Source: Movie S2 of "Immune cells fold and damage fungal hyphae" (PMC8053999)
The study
The authors film macrophages together with the fungal pathogen Candida albicans, which can grow as yeast cells or as long filaments (hyphae), and study how immune cells deal with hyphae that are challenging to engulf because of their length.

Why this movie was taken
It is one of a set showing different macrophage types with live fungus. Here the macrophage is a thioglycolate-elicited peritoneal macrophage (thio-mac) from C57BL/6 mice, with no inhibitor treatment described. The fungus is the live wild-type clinical isolate SC5314, added as yeast cells at three per macrophage; the macrophage of interest contains a hypha. It is a single greyscale transmitted-light panel; cell wall stains were avoided because they disturb immune interactions, so no colour reports a marker. The movie represents about 240 min. The methods give 2 min between images, but the file has only about 36 distinct frames, so the interval between frames here is uncertain. No clock is printed, and the length of the white scale bar is not stated.

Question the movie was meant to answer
What happens over time to a live hypha and to the macrophage that contains it?

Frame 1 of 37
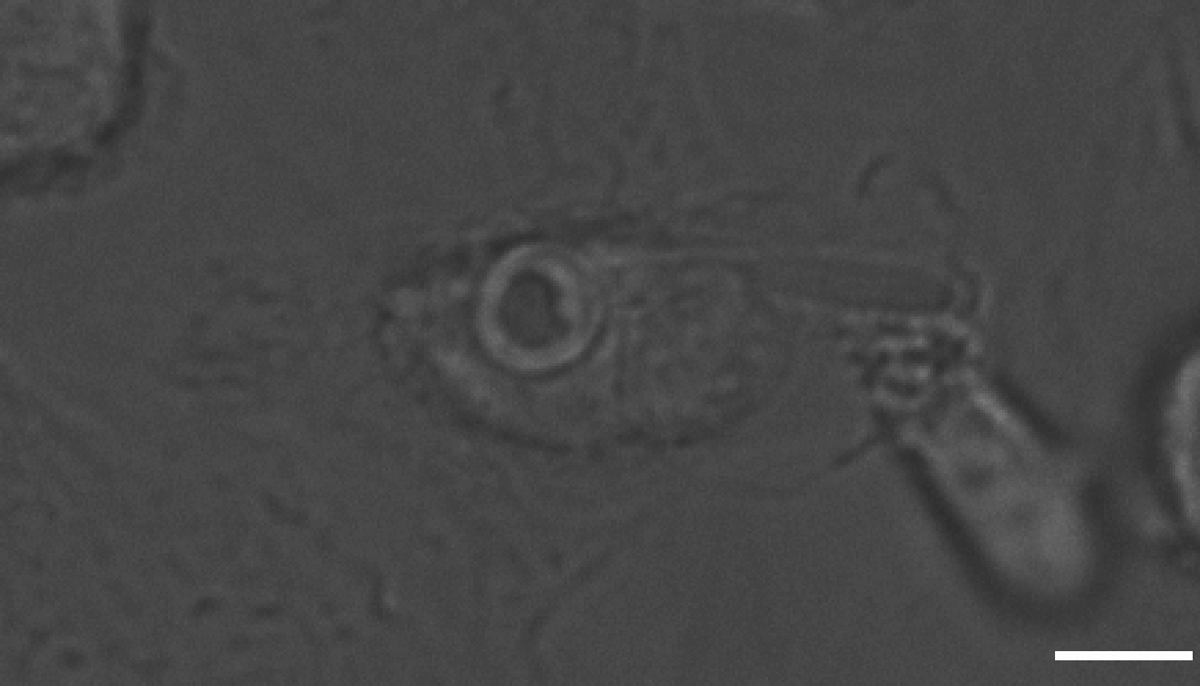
The system is a mouse peritoneal macrophage holding a living fungus that can outgrow it. Macrophages recognise *Candida* through wall sugars such as β-glucan and mannan, using receptors such as Dectin-1, and actin pushes the membrane around the fungus to close a phagosome that then acidifies. A yeast fits such a compartment, but a hypha extends at its tip, driven by turgor and new wall building, and can stretch the phagosome, pierce the cell or escape. Its stiff chitin and glucan wall also resists digestion and bending. The experiment asks which side gives way: the filament or its host.

At the start, the macrophage is flattened and spread, with a thin, faint margin and a granular oval body that probably includes the nucleus. The round, thick-rimmed mother yeast lies within the cell body, and a straight, parallel-walled hypha runs from it to a blunt tip near the cell margin, where curved membrane borders it. The hypha therefore already spans much of the cell and appears unbent. Beside the tip is a cluster of ruffles or vesicles, touching a thicker, elongated cell that is probably a less spread macrophage. One frame cannot show whether the tip is fully enclosed or still growing.

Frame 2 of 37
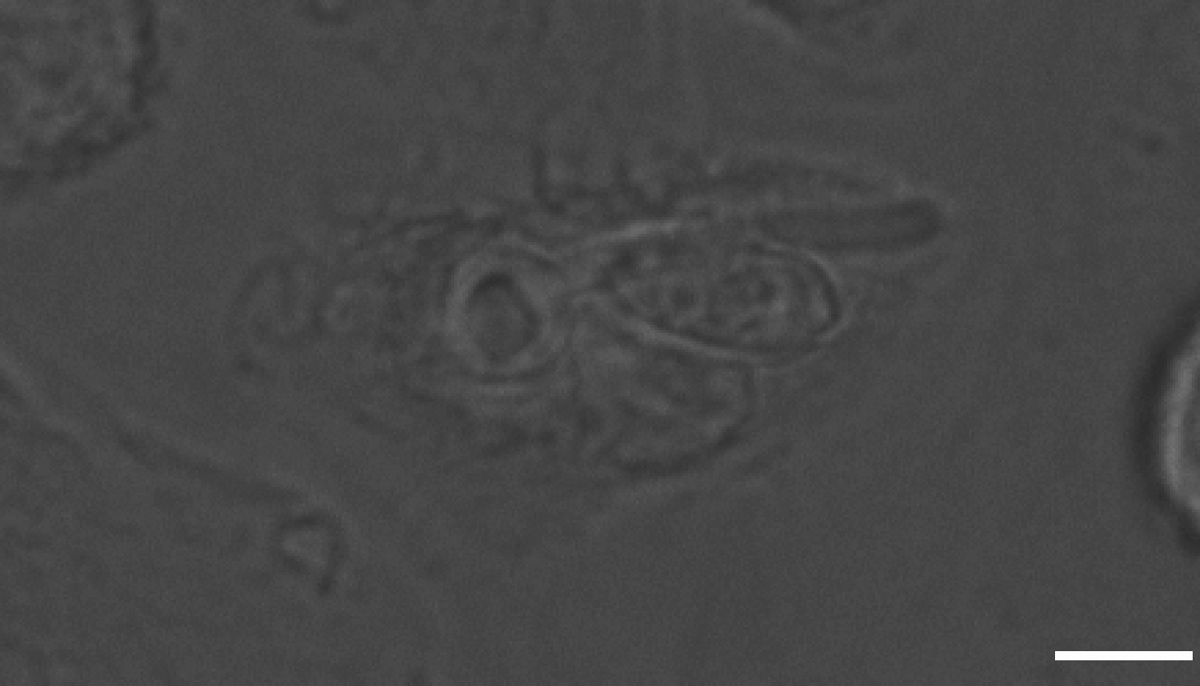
The macrophage is remodelling around a filament that still behaves as a rigid rod. The yeast and hypha have swung together, the tip end moving most, and the hypha stays straight. Yeast-to-tip distance is about 6% longer, a gain that either apical growth or a change in tilt could supply. Cytoskeletal forces in the host, or contact with other cells, probably turned it. Folds now line the macrophage's flank along the hypha, suggesting active actin-driven ruffling. The membrane around the blunt tip is harder to trace, so enclosure remains unresolved.

The thick cell that touched the tip has left that position, along with the ruffled contact. A sharply outlined, granular, tapered body now lies beside the hypha, about where the host's granular oval lay before, with a fainter rounded margin beneath it. It is most likely the host nucleus with cytoplasm gathered along the filament. The departed neighbour crawling over or being taken up by the macrophage is a weaker possibility, because no such transfer was captured. The yeast's softer rim probably reflects a change in height rather than wall damage.

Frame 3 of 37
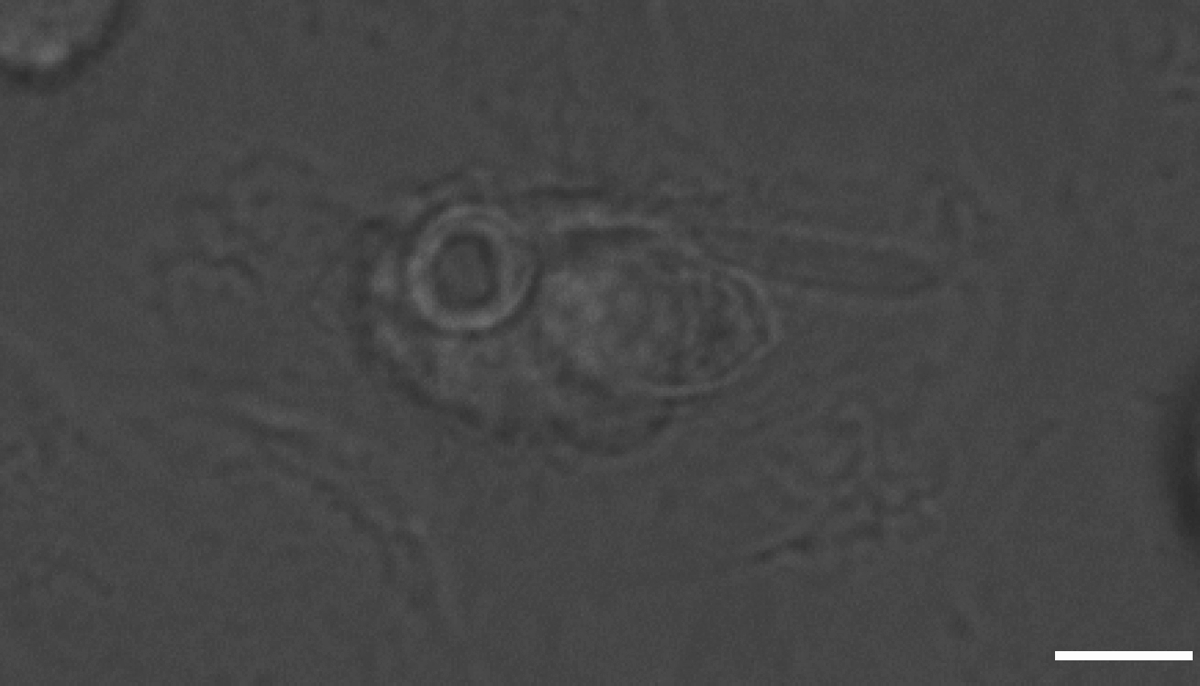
The macrophage has drawn its thick cytoplasm into a more compact oval around the mother yeast, while the filament still projects beyond it. Cortical actomyosin probably drives this gathering. A faint, ruffled sheet still seems to spread past the body on both sides, so the distal hypha may lie under thin lamella rather than outside the cell; membrane around its tip cannot be traced.

The yeast and hypha have swung back the other way. Yeast-to-tip distance has risen by a further 6%, about 12% since the start. Two equal gains in opposite swings hint at apical growth, although tilt could still contribute. The distal hypha now slopes away from the yeast at an angle that hints at a slight bow, but an off-centre origin or tilt could look the same. The faint tip is probably out of focus.

The granular, tapered body now sits within the macrophage's outline, which supports host nucleus and cytoplasm over a neighbouring cell. The yeast's crisp rim supports a height change at frame 2, not wall damage.

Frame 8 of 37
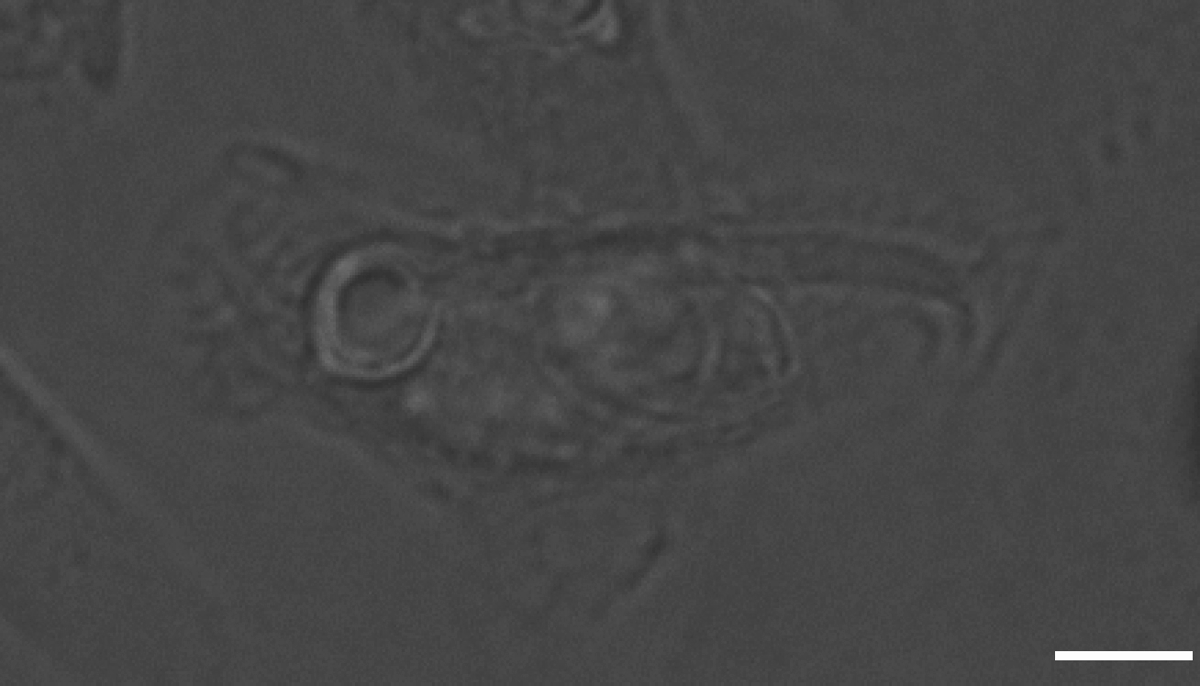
The hypha is alive and growing inside its host, which first shunts it lengthwise. Yeast-to-tip distance increases at every step, to about a quarter more than before; this is too sustained to be just tilt and fits polarised wall building at the apex. At first the yeast and tip slide together toward the yeast end, by about a fifth of the filament's length and much farther than the host body, then return in the next step. Cytoskeletal force probably carried the filament, since growth could not move both ends the same way. After that the tip barely changes position while the mother yeast moves outward to the far end of the macrophage. The growing filament probably pushes against resisting cortex at both ends, though host contraction could also drag the yeast back.

The macrophage stretches along the filament and stays spread. A curved margin passes beyond the tip partway through, strengthening the case for a covering lamella, though not for a sealed phagosome.

The distal hypha runs nearly straight until late in the interval, then bends gently toward the host body. Hooked lines just beyond and beneath the tip are probably macrophage folds rather than hypha. Actomyosin pulling, buckling under confinement or curved growth could explain the gentle bend. Frame 3's apparent bow was probably just geometry.

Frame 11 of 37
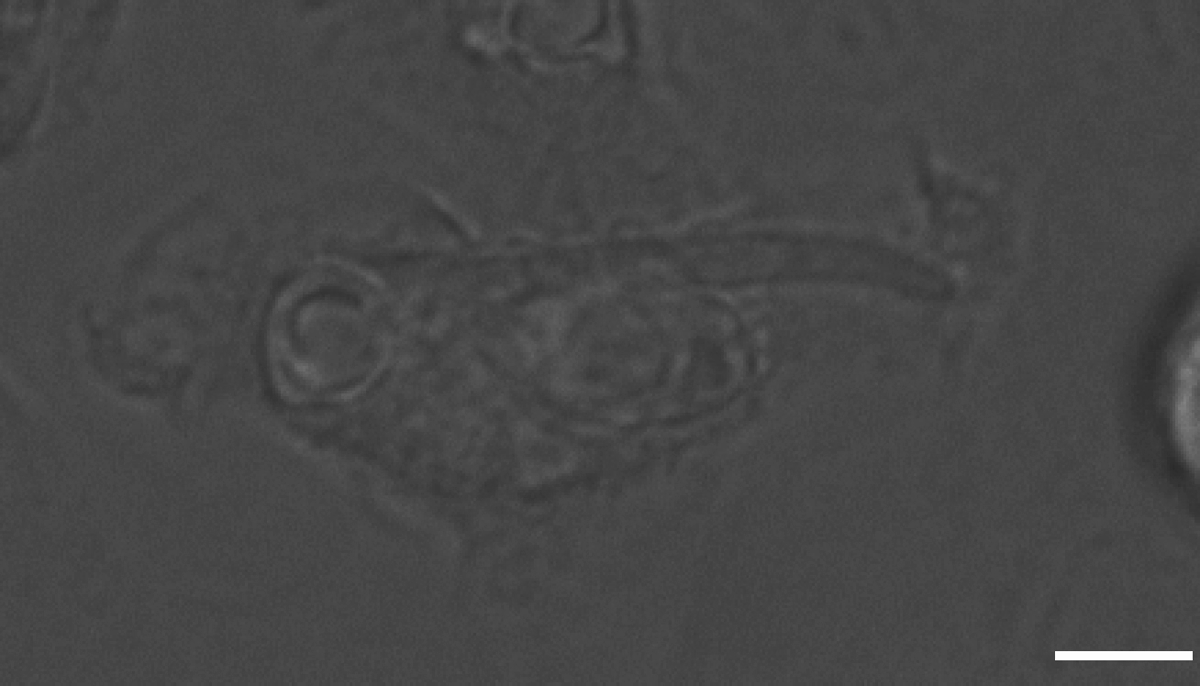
The hypha keeps extending within the macrophage while holding a shallow bow. Yeast-to-tip distance rises by another 6% or so, mostly before the last step, with the tip nearly stationary and the yeast shifting farther outward. This continues the earlier pattern and fits apical growth against a restrained tip, although host movement could also shift the yeast and some of the increase could be tilt.

The curved folds beneath the tip disappear, exposing a blunt end that bends only gently, which supports reading them as macrophage membrane. A persistent gentle bow fits sustained host force or confinement, but equally curved wall growth.

The macrophage's margin remains active: by the end, thin ruffled patches lie beside the tip and beyond the yeast, consistent with actin-driven protrusion, while the granular body stays beside the filament. Membrane now closely borders the yeast, but enclosure of the tip remains unproven. A rounded cell has come nearer without touching the hypha.

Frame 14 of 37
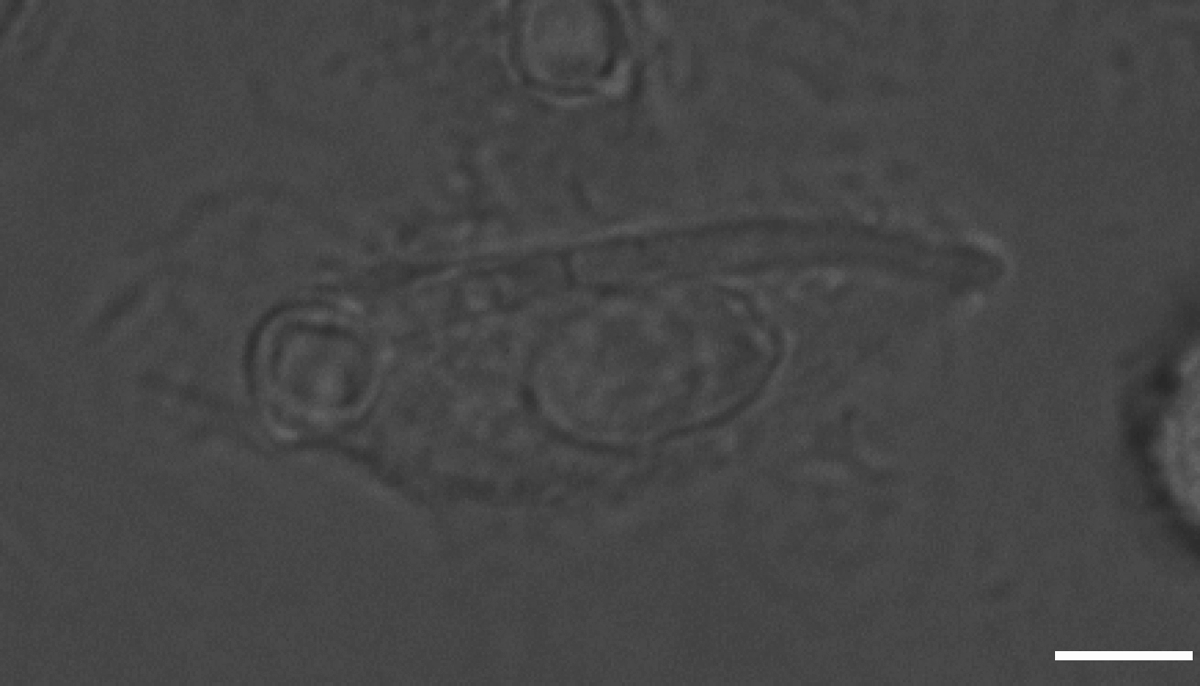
The hypha is still extending inside a living, remodelling macrophage. Yeast-to-tip distance rises at each step, by about 10% overall, consistent with continued apical wall synthesis. At first the yeast shifts outward while the tip hardly moves. In the last step the tip advances and the yeast follows, so the whole filament has also been carried forward, probably by host cytoskeletal forces or released resistance at the tip.

The bend near the tip sharpens briefly, then relaxes into a long shallow arch. A wall fixed in a curve would not straighten this way, so elastic bending under host force or confinement is more likely than curved growth, although tilt may contribute. Ruffles gather around the tip before a close-fitting curved border caps it, strengthening the case for enclosure without proving a sealed phagosome.

The oval beside the hypha now has one smooth, continuous outline, confirming it as probably the macrophage nucleus. A faint transverse line across the hypha, about two-fifths of the way from yeast to tip, could be a septum or an overlying membrane fold.

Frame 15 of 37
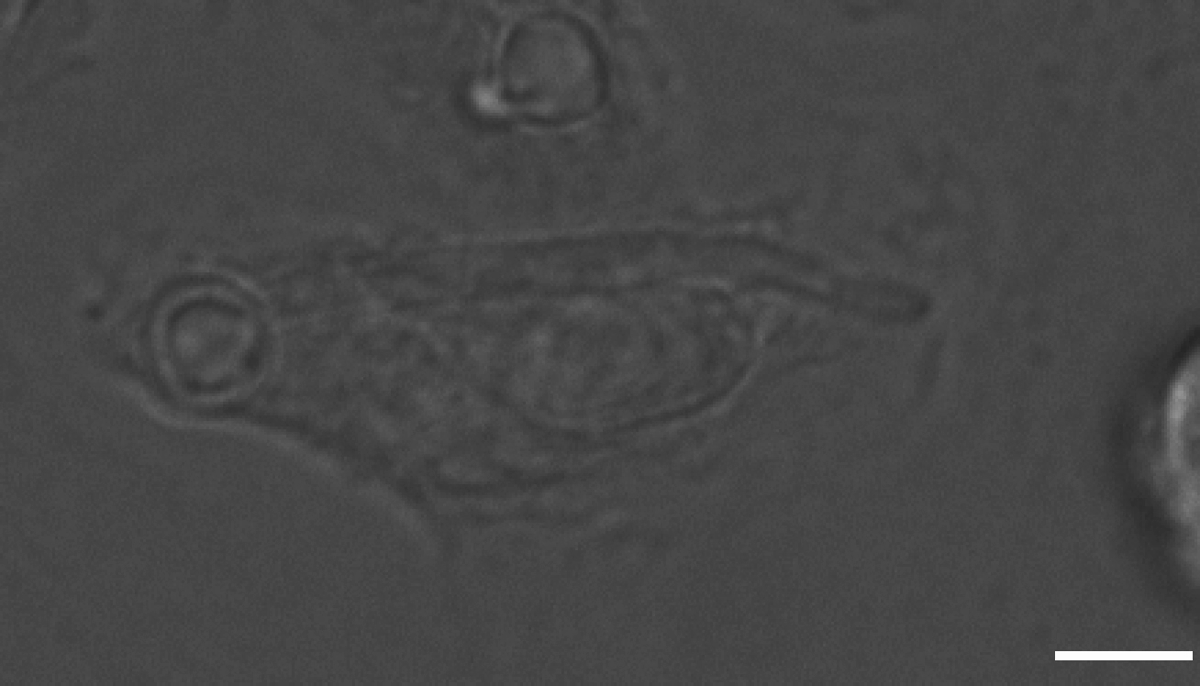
The macrophage has carried the filament back toward its yeast end, reversing the forward shift of the last step, so that advance was not the start of an escape. The yeast moves outward more than the tip retreats, and both move farther than the nucleus, so the filament has slid within the cell as well as being carried with it. Yeast-to-tip distance grows by only about 4%, compatible with continued apical growth but too small to separate from straightening or tilt.

The host now tapers around the yeast, with a smooth concave margin beside it. Such an edge suggests cortical tension between adhesions, so actomyosin probably helps move the filament. The hypha runs fairly straight past the nucleus, then turns more sharply in its distal part, consistent with renewed local bending, although overlapping membrane may exaggerate the angle.

The close-fitting border at the tip is no longer visible, leaving enclosure there unresolved; defocus could hide it. The transverse line cannot be made out in this focal plane either, so a septum is neither supported nor excluded here.

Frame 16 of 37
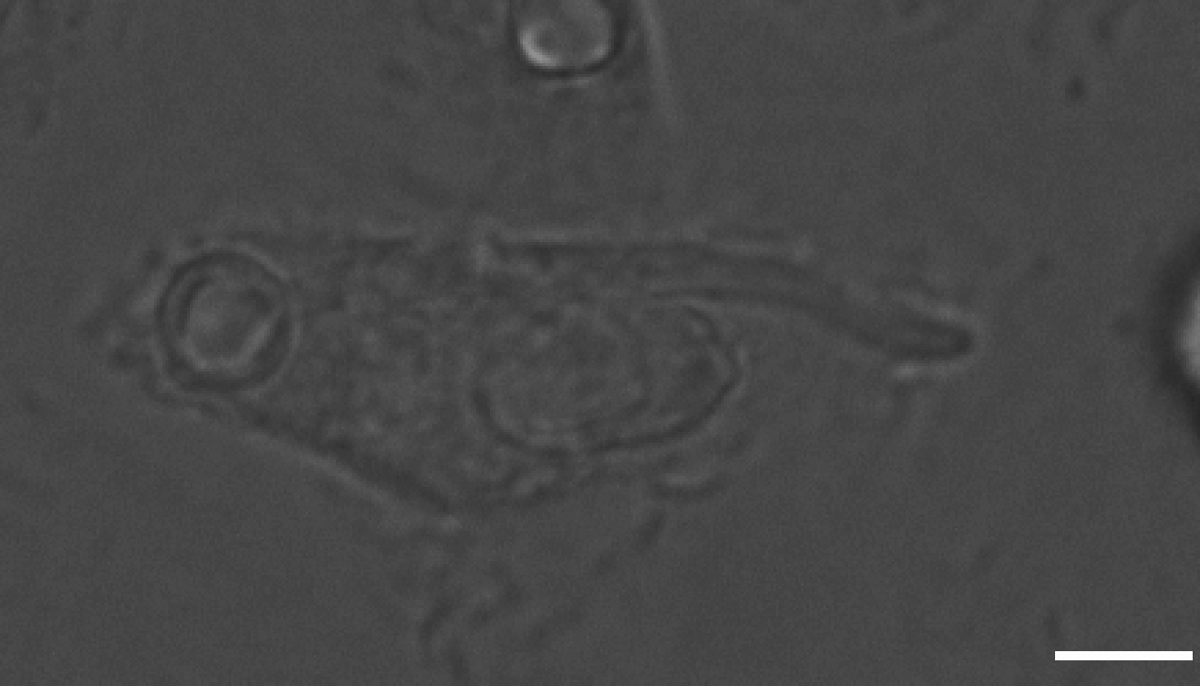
The hypha has pushed forward at its tip end again and is now more bent, so the filament shuttles back and forth within the macrophage without escaping. The tip advances well beyond its previous position and the yeast follows by less, while the nucleus hardly shifts or moves slightly the other way. Yeast-to-tip distance rises by about 4% even as the arch past the nucleus deepens. Straightening, which I considered at frame 15, therefore cannot explain this gain; apical growth is more likely, although a change in tilt as the tip came into focus could contribute.

The macrophage's concave flank has pulled straighter, and its lower corner ends in thin, ruffled extensions, suggesting that cortical tension and protrusion are still redistributing. Such forces probably both carry and bend the filament. A thin fold now lies along one side of the tip, perhaps host membrane, but the bright rim could be an optical edge of the wall, so enclosure remains unproven.

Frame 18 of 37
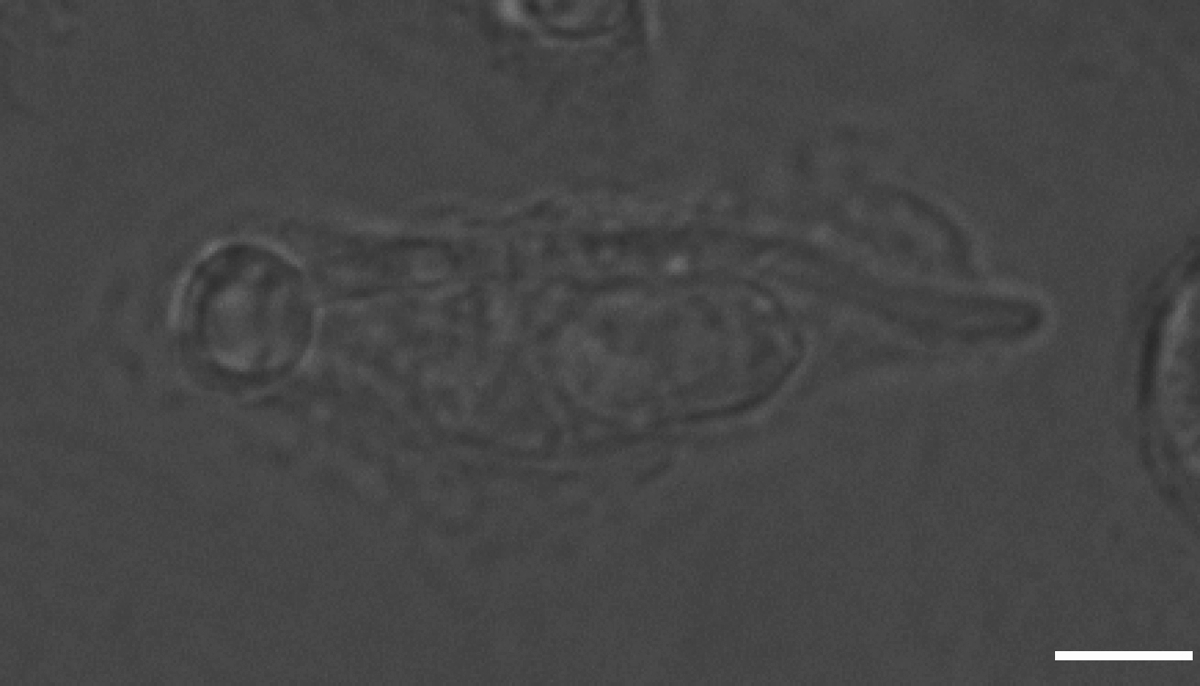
The macrophage first moves with the filament toward the hyphal tip, then the two uncouple. Yeast, nucleus and tip initially advance by similar amounts, with the tip slightly ahead, so this is mostly host movement. The yeast then slides back relative to the nucleus while the tip nearly holds its place. Yeast-to-tip distance increases at both steps, by roughly 8% overall, which fits continued apical growth, with the added length pushing the yeast end outward, though partial unbending may contribute.

A dark transverse line crosses the hypha again, the same distance from the yeast as the line at frame 14. The hypha has lengthened meanwhile, so the line travels with the filament, as a septum would, rather than with the host membrane. New length is therefore added beyond it, toward the tip.

The macrophage loses its pulled-out flank corner and narrows into a spindle, leaving the yeast as a bulge at one end, probably through adhesion release and cortical contraction. Spiky ruffles around the distal hypha give way to a rounded lobe beside it, consistent with actin-driven protrusion. A tapering margin on the other side also converges on the tip, favouring a close host covering without proving it.

The distal hypha now curves back along the filament's axis, forming a gentle S that suggests bending forces at more than one point.

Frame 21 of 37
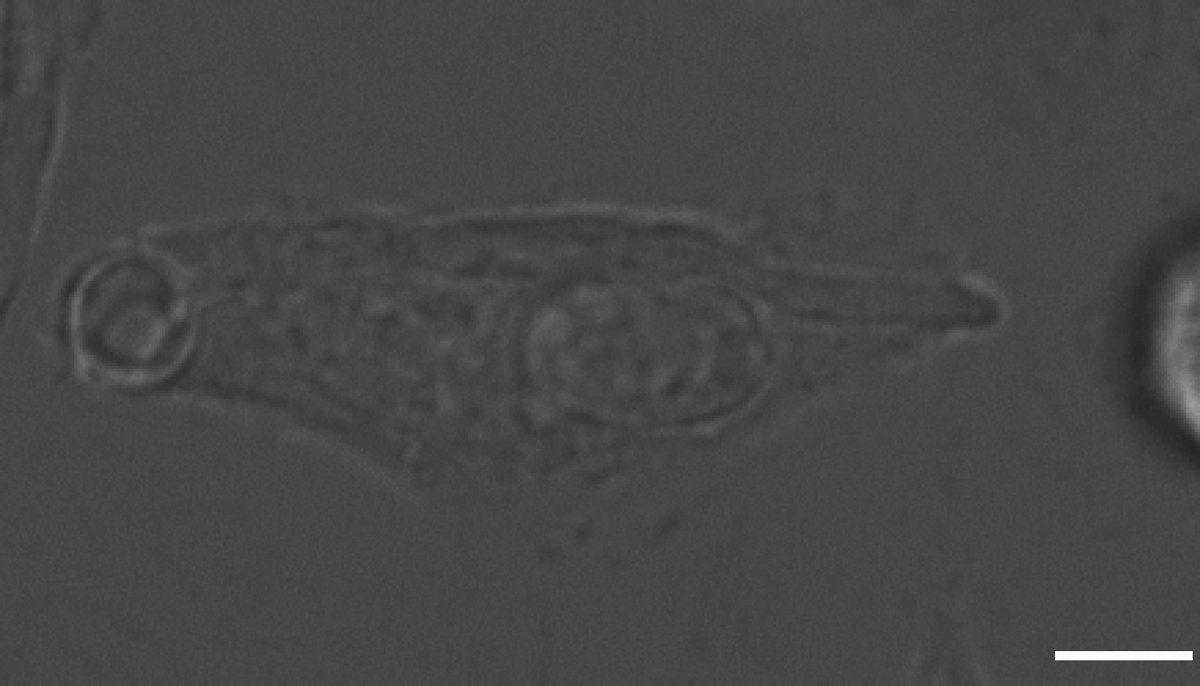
The hypha keeps lengthening, and the macrophage stretches to accommodate it instead of breaking or letting it go. Yeast-to-tip distance rises at every step, by roughly 8% overall. The S-bend relaxes into a nearly straight distal segment, so unbending supplies part of this gain, with apical growth probably supplying the rest. The tip advances slightly, then retreats, staying nearly fixed relative to the nucleus, while the yeast slides much farther outward. A growing tip restrained by host cortex would push the yeast end this way, although host tension could also pull it.

The macrophage now tapers tightly onto the yeast, with a concave flank and a smooth margin along the opposite side, consistent with cortex stretched between filament and adhesions. The cell broadens again near the nucleus, so its spindle shape was temporary. The rounded lobe beside the tip disappears within one step, so that protrusion was brief. Bright edges now flank the tip, but defocus could produce them, leaving enclosure unproven.

